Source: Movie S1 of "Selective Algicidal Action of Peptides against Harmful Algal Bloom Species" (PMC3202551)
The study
The authors add synthetic antimicrobial peptides, modified from the Helicobacter pylori peptide HP(2-20), to cultures of marine microalgae and test whether and how they affect the cells.

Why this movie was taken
It is part of the basic light-microscopy description of red-tide algae after peptide is added. The cells are Chattonella marina, a raphidophyte flagellate collected off the South Sea coast of Korea and grown in f/2 seawater medium, here with 4 µM of the peptide HPA3. Single panel, inverted light microscope with a colour camera; no fluorescent label or dye is mentioned, so the colours seen are those of the unstained cells. No untreated control is shown in this file. A clock at lower left runs from 00'00'00 to 00'01'00, probably hours'minutes'seconds (about 1 min), though the format is not explained. How long after peptide addition filming began is not stated. No scale bar.

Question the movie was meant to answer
Does the appearance of C. marina cells change in the presence of HPA3, and if so, how and when?

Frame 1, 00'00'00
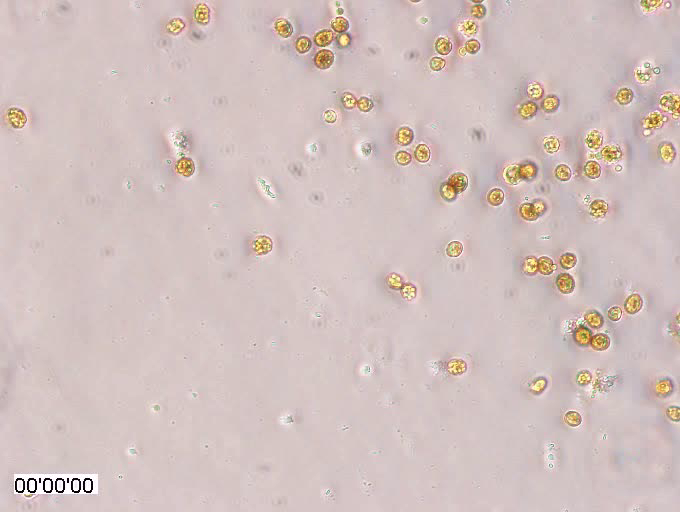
*Chattonella marina* is a single-celled raphidophyte that swims with two unequal flagella and is normally drop- or spindle-shaped. It has no rigid wall, so only a plasma membrane with a carbohydrate-rich coat separates its cytoplasm from seawater. Many chloroplasts lie beneath that surface, and their chlorophylls and carotenoids supply the natural contrast here. HPA3 is a short cationic peptide; in other systems, such amphipathic helices bind negatively charged membranes and make them leaky. If that happens here, ions and water should cross uncontrolled, and the cell should lose its shape, swell, bleb or burst. The experiment probes whether this exposed membrane fails, and how fast.

The population already looks stressed: nearly all cells are round or oval rather than tapered, and no flagella can be resolved. Most still hold their pigmented plastids within a smooth outline, so they have not lysed. Others have a lumpy margin with plastids bulging at the surface, a few carry small vesicles or beads, and granular material lies beside several cells, probably spilled contents or discharged mucus. Peptide exposure before filming could explain this, but raphidophytes also round up after handling, and without an untreated control or the time of addition the cause stays open. One frame cannot show whether any cell is swimming.

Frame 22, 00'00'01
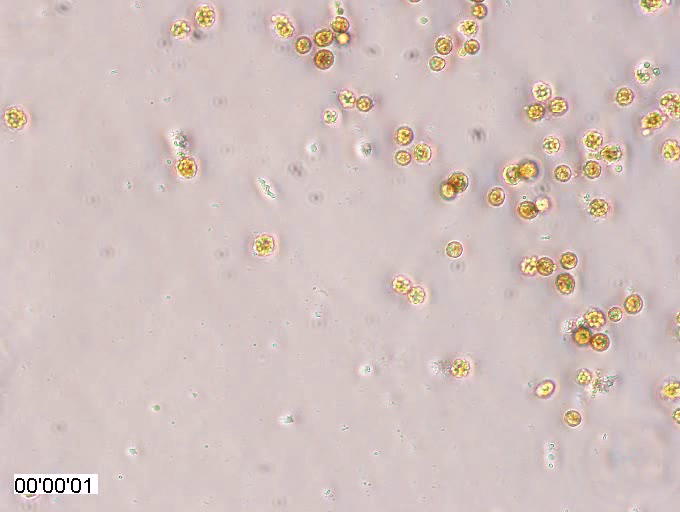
Some *Chattonella* cells are losing their compact shape within about a second, if the clock counts seconds. The isolated cell at the far left, a pair near the top and one member of a lower-right cluster broaden progressively, and their plastids spread into separate lobes at a scalloped margin. This fits water entering a cell whose membrane no longer controls ion flow, so the cytoplasm swells and the plastids are pushed apart. The membrane or its cortical support could instead be giving way locally. Rolling or a change in height could mimic this in single cells, but neighbours that stay compact argue against a field-wide focus shift.

The response is uneven: many cells keep a smooth outline, perhaps because they bind peptide or fail at different times. No cell clearly bursts here. Nor does any swim: most hold position and a few drift less than about a cell diameter, whereas healthy *Chattonella* would typically cover body lengths in this time. Propulsion has probably stopped.

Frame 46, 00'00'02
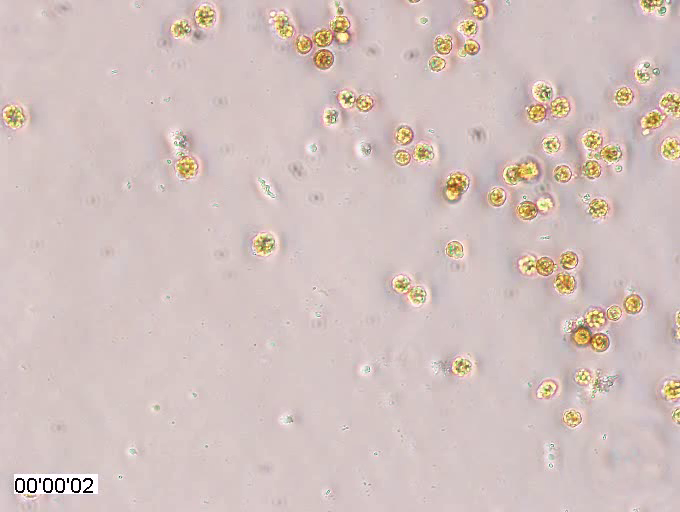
More *Chattonella* cells are joining the change, which suggests each membrane reaches its failure point at its own time. Several cells that were compact a second ago, including the largest of the four-cell group at centre right and the lone cell below the lower-right clusters, now have lumpy margins with plastids resolved as separate bodies. In the upper-right trio, the top cell broadens gradually, and its plastids pull away from part of the outline, leaving a clear zone beneath the surface. That fits water entering the cell, or membrane lifting off the cytoplasm as a bleb. The paler look of these cells probably reflects plastids spreading out and overlapping less rather than pigment loss, though a change in height could contribute.

Small vesicles now protrude more clearly from a cell near the top left, consistent with local blebbing. Some cells remain smooth and dense, and none clearly bursts. The overlapping central pair shifts position slightly, more like passive drift or settling than swimming.

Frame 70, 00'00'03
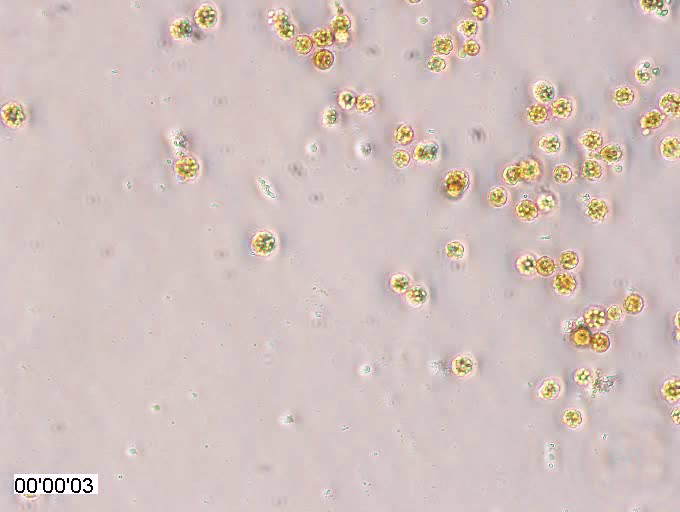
Swelling keeps recruiting *Chattonella* cells one at a time, and those already affected go further. In the central trio, the right-hand cell stretches gradually to one side over this second, and its plastids crowd unevenly instead of spreading evenly. That one-sided expansion suggests its surface yields most at one weak patch, as in a large bleb, rather than uniform swelling, although rolling could contribute. The two lower cells of the upper-right trio turn from fairly smooth to scalloped, as does the darker cell of the pair just below the overlapping cells. The oval cell near the lower-right granular material becomes broader and rounder, as expected if water inflow is inflating an unwalled cell.

Plastids stay within the cells and keep their pigment, so the membrane is probably leaking or deforming, not yet rupturing. A few dense, smooth cells persist, including the darkest cell in the lower-right cluster. The partners in the overlapping pairs look sharper or dimmer mainly through a change in height, so they are weak evidence of swelling.

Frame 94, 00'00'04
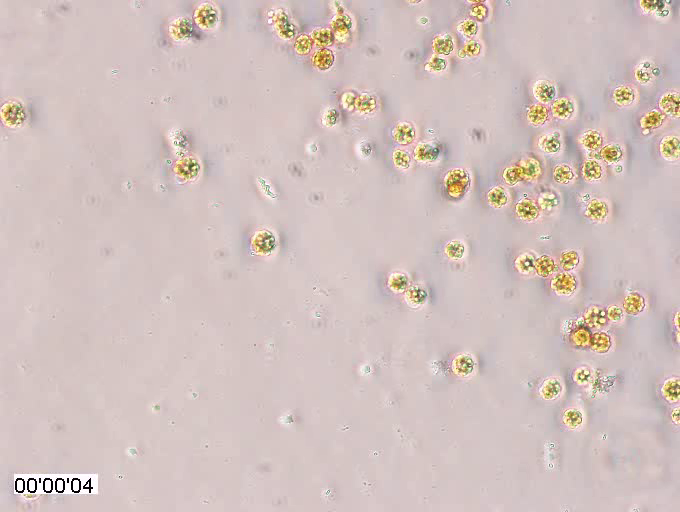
The last dense *Chattonella* cells are now giving way, so their earlier smoothness looks more like a delay than lasting resistance. The dark cell at the bottom of the top cluster and the outermost cell of the lower-right cluster both turn from smooth discs into scalloped ones, with plastids standing apart. The darkest cell in that cluster is only starting to become lumpy. The top cell of the central trio broadens steadily, consistent with continuing water entry.

Other cells fail more locally. Late in this second, the left cell of the small pair above that trio becomes pale and lopsided, and a cell below the top-right group develops a bright bulge on one side, probably a bleb where membrane has come away from its cortical support. The pale cell at centre right also widens while its plastids thin out, though some defocus may add to its paleness.

No cell clearly bursts. Without an untreated control, this spreading failure fits HPA3 membrane damage but does not prove it.

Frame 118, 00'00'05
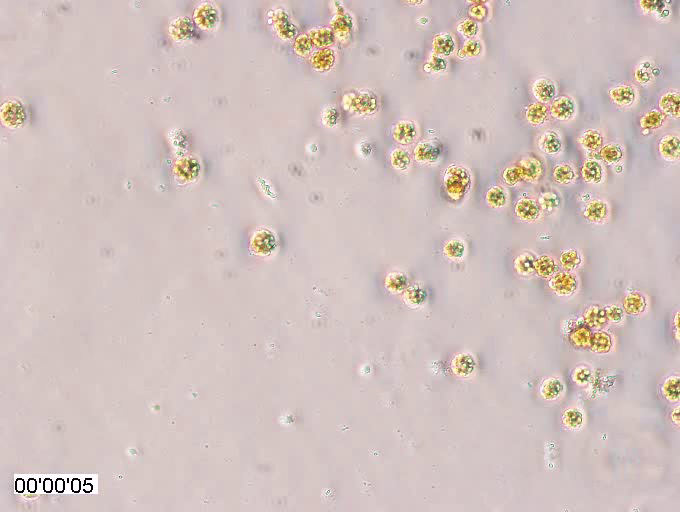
Late-responding *Chattonella* cells are now losing their compact form, which supports delayed membrane failure rather than resistance. The darkest cell in the lower-right cluster, only starting to turn lumpy before, widens over this second and becomes lobed as its plastids begin to stand apart. The dense oval body left of the overlapping pair is really two cells, one lying partly over the other. The upper one loosens, its plastids separating as its outline lengthens, while the lower one still shows as a compact, pale-edged disc beneath it.

Uneven yielding also continues in cells already affected. The lone cell above the upper-right granular cells gains a one-sided extension, and the small cell above the central pair has its plastids shifted to one side, leaving a clear region. The lopsided cell above the central trio has spread against its neighbour until the boundary is hard to see; contact or overlap explains this more simply than fusion.

No cell visibly bursts and pigment stays inside, so swelling and blebbing still precede any lysis.

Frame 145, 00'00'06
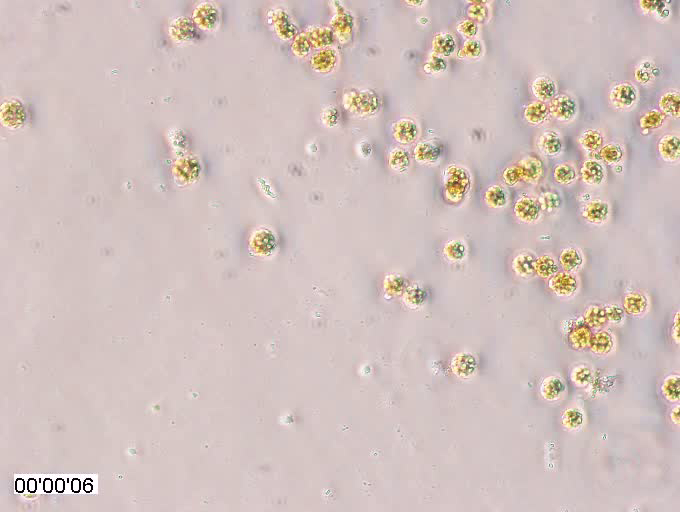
Local surface failure and general swelling now run side by side in these *Chattonella* cells. The left cell of the lower-central pair pushes out a small bright bulge on its outer side about halfway through this second. The bulge appears quickly and persists, as expected of a bleb where membrane has lost its cortical support and internal pressure drives fluid into it.

The lone cell with a one-sided extension instead inflates gradually into a rounder, broader body. Its weak side probably yielded first, and continuing water entry then stretched the rest of the unwalled surface. In the two overlapping cells left of the central overlapping pair, the upper cell keeps loosening into distinct plastids, while the lower one remains compact. The upper-right member of the four-cell group also broadens and gains a small bulge on its outer side.

Plastids remain pigmented and enclosed, and no cell clearly bursts. The membranes are therefore probably leaky but still hold large organelles, though whether small molecules escape cannot be seen here.

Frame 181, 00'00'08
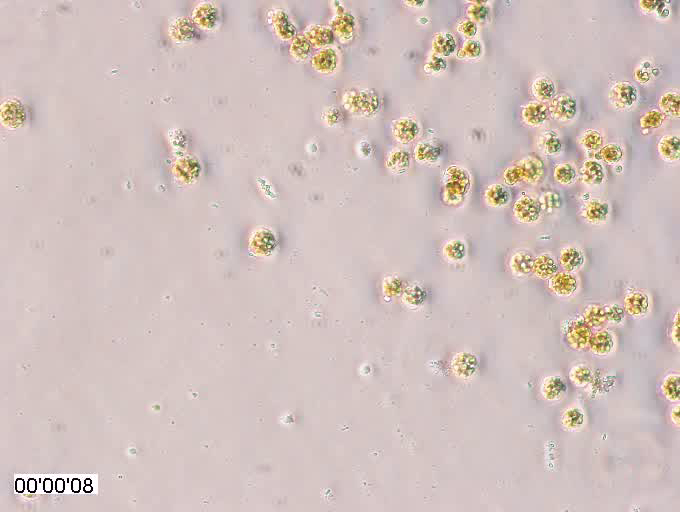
The *Chattonella* population is swelling more slowly: cells already about a fifth wider than at the start gain only a few per cent over this interval, against most of their gain in the first four seconds. The driving gradient has probably weakened as ions and water run in, or the stretched surface now resists more.

The lower of the two overlapping cells left of the central overlapping pair begins to give way late: it changes from a compact, pale-edged disc to a lumpy body with plastids standing apart. Partners in contact therefore fail several seconds apart. The upper-right member of the four-cell group keeps pushing its outer side outward, with a clear gap opening among its plastids there. The bleb on the left cell of the lower-central pair persists without obvious growth, perhaps because local pressure has equalised.

No cell visibly bursts or swims. A refocus begins at about 7 s, when suspended particles change from bright to dark, so plastids that sharpen from then on are weak evidence of new damage; the earlier widening took place while those particles looked unchanged.

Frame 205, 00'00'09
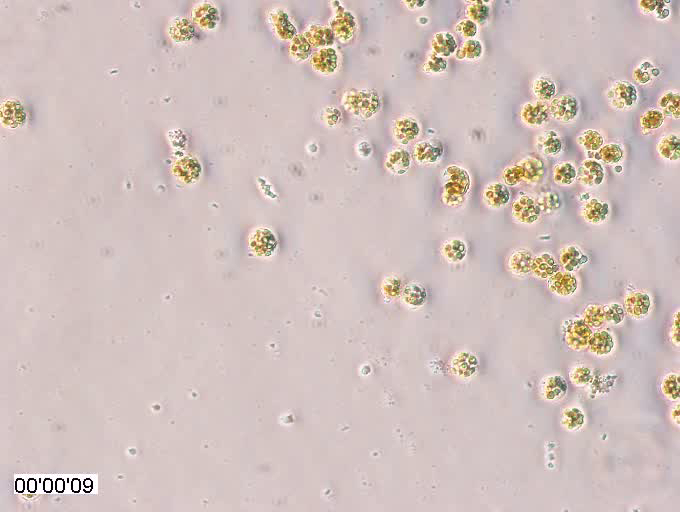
One *Chattonella* cell yields locally while the rest of the population goes on swelling slightly. The upper-right member of the four-cell group, already bulging on its outer side, becomes clearly lopsided: several plastids and pale sacs stand out there around an open gap. Its surface has probably weakened on that side, letting internal pressure push organelles into a broad bulge. Whether the membrane has opened or only stretched cannot be resolved, but the plastids stay beside the cell and keep their pigment, so this is not a full burst. The refocus that finishes in this second exaggerates how sudden the change looks.

In the two overlapping cells left of the central overlapping pair, the upper cell's plastids form a curved mass with a clear space beside them, consistent with membrane lifting off the cytoplasm, and the lower cell's plastids now stand apart.

The bleb on the left cell of the lower-central pair is still attached. It looks dimmer only because focus has moved, as the free particles do too, so the membrane has not resealed or drawn it back.

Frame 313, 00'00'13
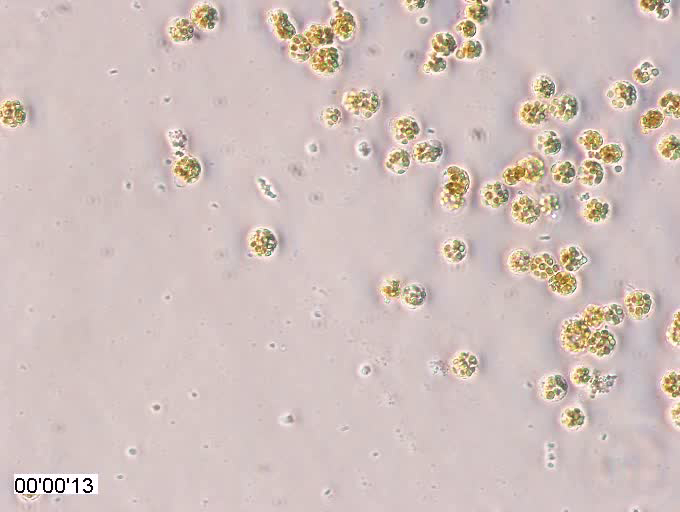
The *Chattonella* population reaches its greatest size in these four seconds. Its total pigmented area is now about 1.6 times that at the start, so cells are on average about a quarter wider, and a roughly spherical cell would have nearly doubled in volume. Swelling on this scale fits ions running down their gradients through a leaky membrane, with water following and no wall to stop it.

The large left cell of the lower-right cluster inflates into a broader body by about 11 s, and its plastids part around a paler middle. It spreads over the granular beads at its margin, which probably are covered rather than reabsorbed. The lowest cell of the top cluster also widens. The cell left of the lower-right granular material keeps a clear zone between plastids and outline, as expected when water fills space faster than organelles can.

A pale vesicle becomes visible beside the ragged cell below the overlapping pair, probably membrane shed or blebbed from it. The lopsided four-cell-group member keeps its protruding plastids. Pigmented plastids stay together and no cell visibly bursts.

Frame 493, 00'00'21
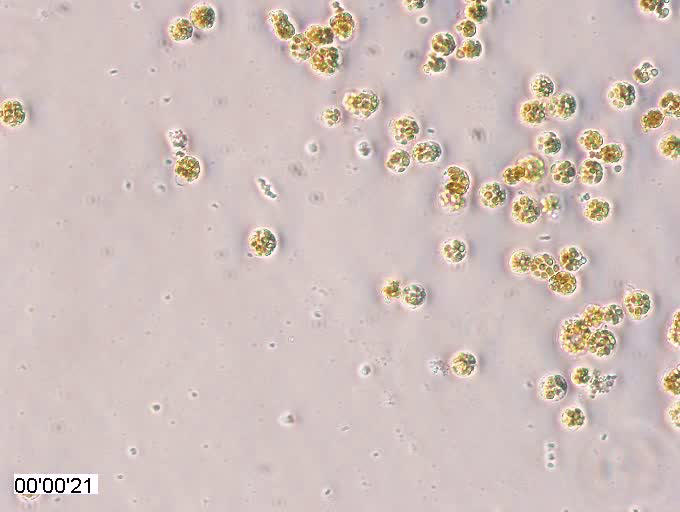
*Chattonella* cells have stopped swelling and are starting to shrink. Over these eight seconds the population loses about 4% of its pigmented area, and some single cells lose more: the isolated cell below the granular patch at upper left becomes about 8% narrower. Focus holds steady, as free particles look unchanged, so this is probably a real loss of volume. If lesions have grown enough to let larger solutes out, the osmotic pull on water would fall and the unwalled cell would slacken. Active volume recovery could look similar, but nothing here shows the cells still have that control.

The large left cell of the lower-right cluster keeps the paler middle it gained at about 11 s, with plastids ringed around it. Fluid may still fill its centre, or the softened cell may be flattened.

The lopsided member of the four-cell group keeps its protruding bodies. No cell swims or visibly bursts, and pigment stays with the plastids. Eight more seconds without swimming strengthens the case for lost motility, but cannot show whether the cells are dead.

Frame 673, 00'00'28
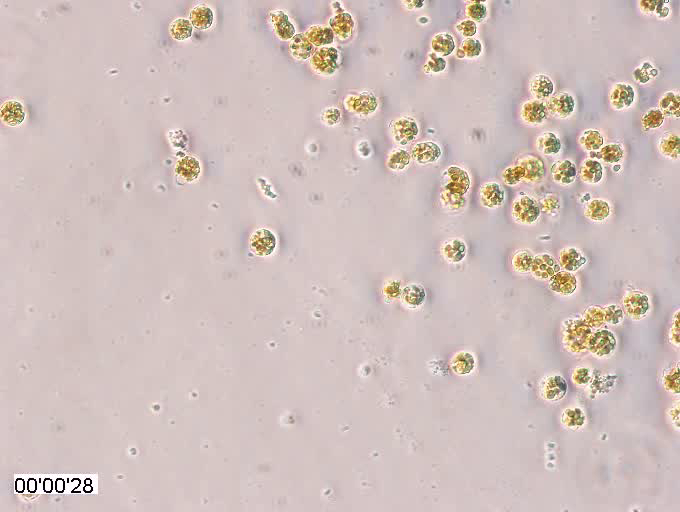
These *Chattonella* cells go on shrinking slowly, losing about another 4% of their pigmented area in seven seconds, with no bursting and no return of swimming. Plastids move closer together inside many outlines, so fluid is leaving rather than the cells simply settling.

The clearest single change is the ragged cell just below the overlapping central pair. It contracts from a loose group of rounded bodies with gaps between them into a tight tuft by about 26–28 s, with a thin pale fringe and a clear vesicle still beside it. This looks like quiet collapse: the surface has probably failed, fluid has escaped without a visible burst, and the plastids remain stuck together. The small lone cell to the left of that pair also packs its plastids into a dense clump.

The large left cell of the lower-right cluster still has its paler middle at 28 s. The lopsided four-cell-group member keeps bodies protruding on its outer side, though the gap between them is narrowing.

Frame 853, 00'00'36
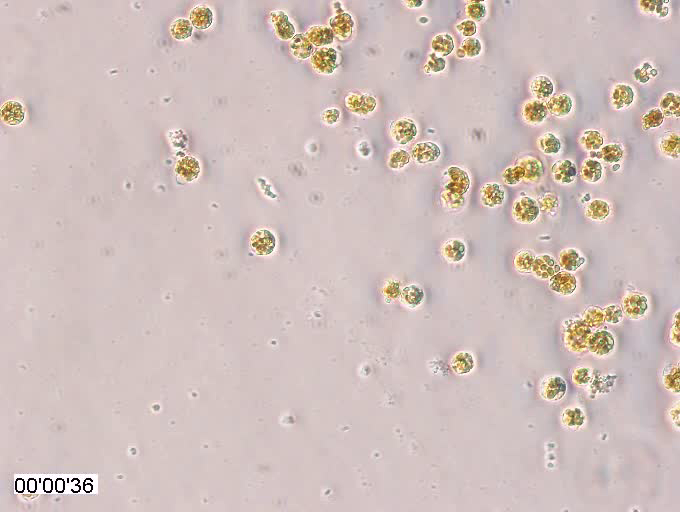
*Chattonella* cells keep contracting gently, losing a further 4% or so of pigmented area over these eight seconds while staying immobile and pigmented. If only small ions leaked, trapped proteins should keep drawing water in and the cells should go on swelling. Shrinkage instead suggests that larger solutes have escaped too, perhaps through lesions widened by the earlier stretching, so that a gel-like cytoplasm and its plastids draw together.

The upper-right member of the four-cell group shows this well. The gap on its outer side closes by about 32–36 s and its plastids pack back into one rounded mass, leaving a single small body attached beyond the margin, probably a vesicle or stranded plastid. The bulge has therefore deflated; this is not evidence of repair, since passive loss of pressure would do the same.

The large left cell of the lower-right cluster likewise narrows, and its paler middle becomes smaller. No cell bursts, and no new cell breaks apart.

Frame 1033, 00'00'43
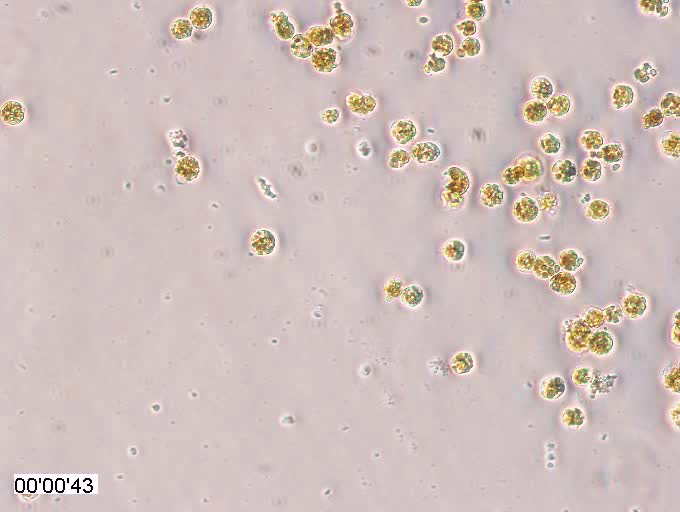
Contraction continues but slows: the *Chattonella* population loses only about 3% of its pigmented area in these seven seconds. Each cell is probably approaching a size set by its remaining solutes and by how tightly its plastids and cytoplasmic gel can pack. Many outlines now look rounder and smoother than at the height of swelling, with plastids pressed together again, but this is not recovery, because no cell swims or regains a tapered shape.

The large left cell of the lower-right cluster nearly closes its paler middle as it narrows, and some of the granular beads it had spread over come back into view. The four-cell-group member is almost round, with one small body still attached outside, so that body is probably tethered by membrane or surface coat. The ragged cell below the overlapping central pair stays a tight tuft of plastids with its vesicle alongside and does not disperse. Retained plastid pigment does not show that the cells are alive.

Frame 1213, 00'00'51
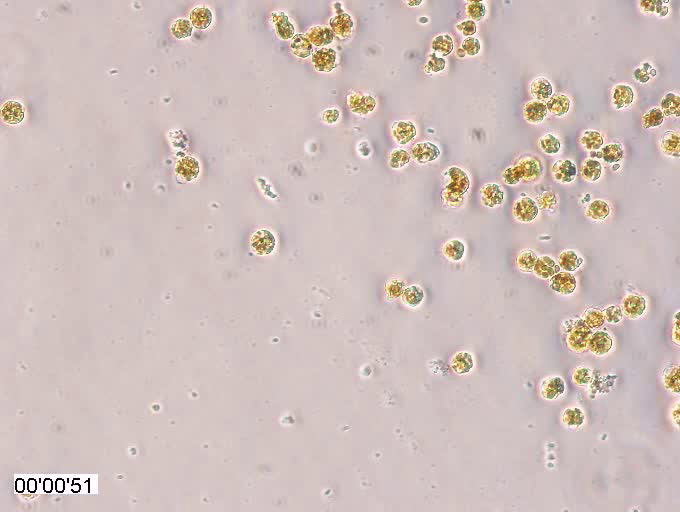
These *Chattonella* cells are nearly at rest: they contract by only about 2% in pigmented area over eight seconds, and none swims or bursts. They are still larger than at the first frame, so the swelling has been only partly reversed.

In the upper of the two overlapping cells left of the central overlapping pair, plastids remain in a curved mass beside a clear space. That fluid-filled space has survived the contraction, so the cytoplasm has not simply returned to fill its old outline. The four-cell-group member keeps its single attached body.

The granular material beside the two lower cells neither spreads nor drifts away. Mucus or shed surface coat could bind it; mild agitation readily releases the carbohydrate coat of *Chattonella* (PMC8868398). Spilled cytoplasm is also possible, because in the study's companion movie with the related peptide HPA3NT3 a cell breaks down and its contents stay together as one mass for tens of seconds. The same sticky material could hold the cell clusters together, although cells simply resting on the chamber floor would look similar.

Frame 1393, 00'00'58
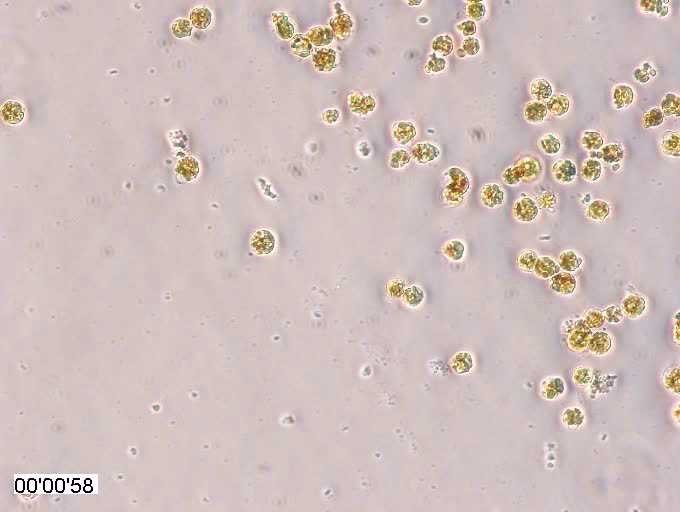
The *Chattonella* cells have effectively stopped changing: over seven seconds their pigmented area falls by less than 1%, and none swims, bursts or regains a tapered shape. A leak that ran down ion gradients, calcium control and ATP could stop flagellar beating without tearing the membrane wide open, but the frames show only the immobility.

The outcome differs between neighbours. Most cells are again rounded and full of closely packed plastids after swelling and partial shrinkage. The ragged cell just below the overlapping central pair ends as a bare-looking tuft; it began filming as a compact cell, turned pale and lobed, and then collapsed. The cell near the upper-right edge that was already lumpy with beads at the first frame is still an irregular body with plastids crowded at one end. These may be different degrees of the same membrane failure, set by how much surface gave way in each cell.

HPA3 remains a plausible cause, unproven without an untreated control.

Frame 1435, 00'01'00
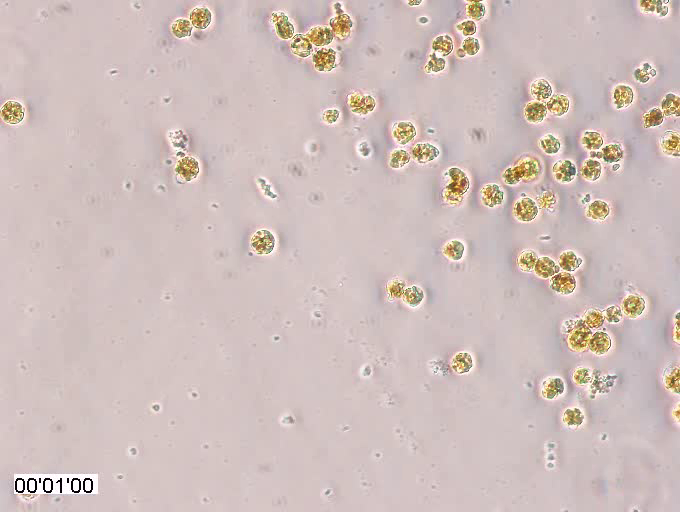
These *Chattonella* cells end the minute rounded, immobile and pigmented, with no visible swelling, shrinkage or bursting over the last two seconds. They remain roughly 15% wider than at the first frame, but narrower than at their largest. Beating flagella, though too thin to resolve here, should jostle a free cell or stir loose matter beside it. Yet the granular patches next to the lower cells and the small bodies around the four-cell group keep their places, which supports stopped or lost flagella rather than cells that beat but are merely stuck. Stalled cells would also sink, which probably explains why so many rest near one focal plane.

The movie therefore catches the change in volume, a fast swelling followed by slow partial shrinkage, but not the loss of swimming or tapered shape, which came before the first frame. HPA3 making the exposed membrane leaky fits this sequence. Handling or osmotic stress cannot be excluded without a control, and the time since peptide was added is unknown.

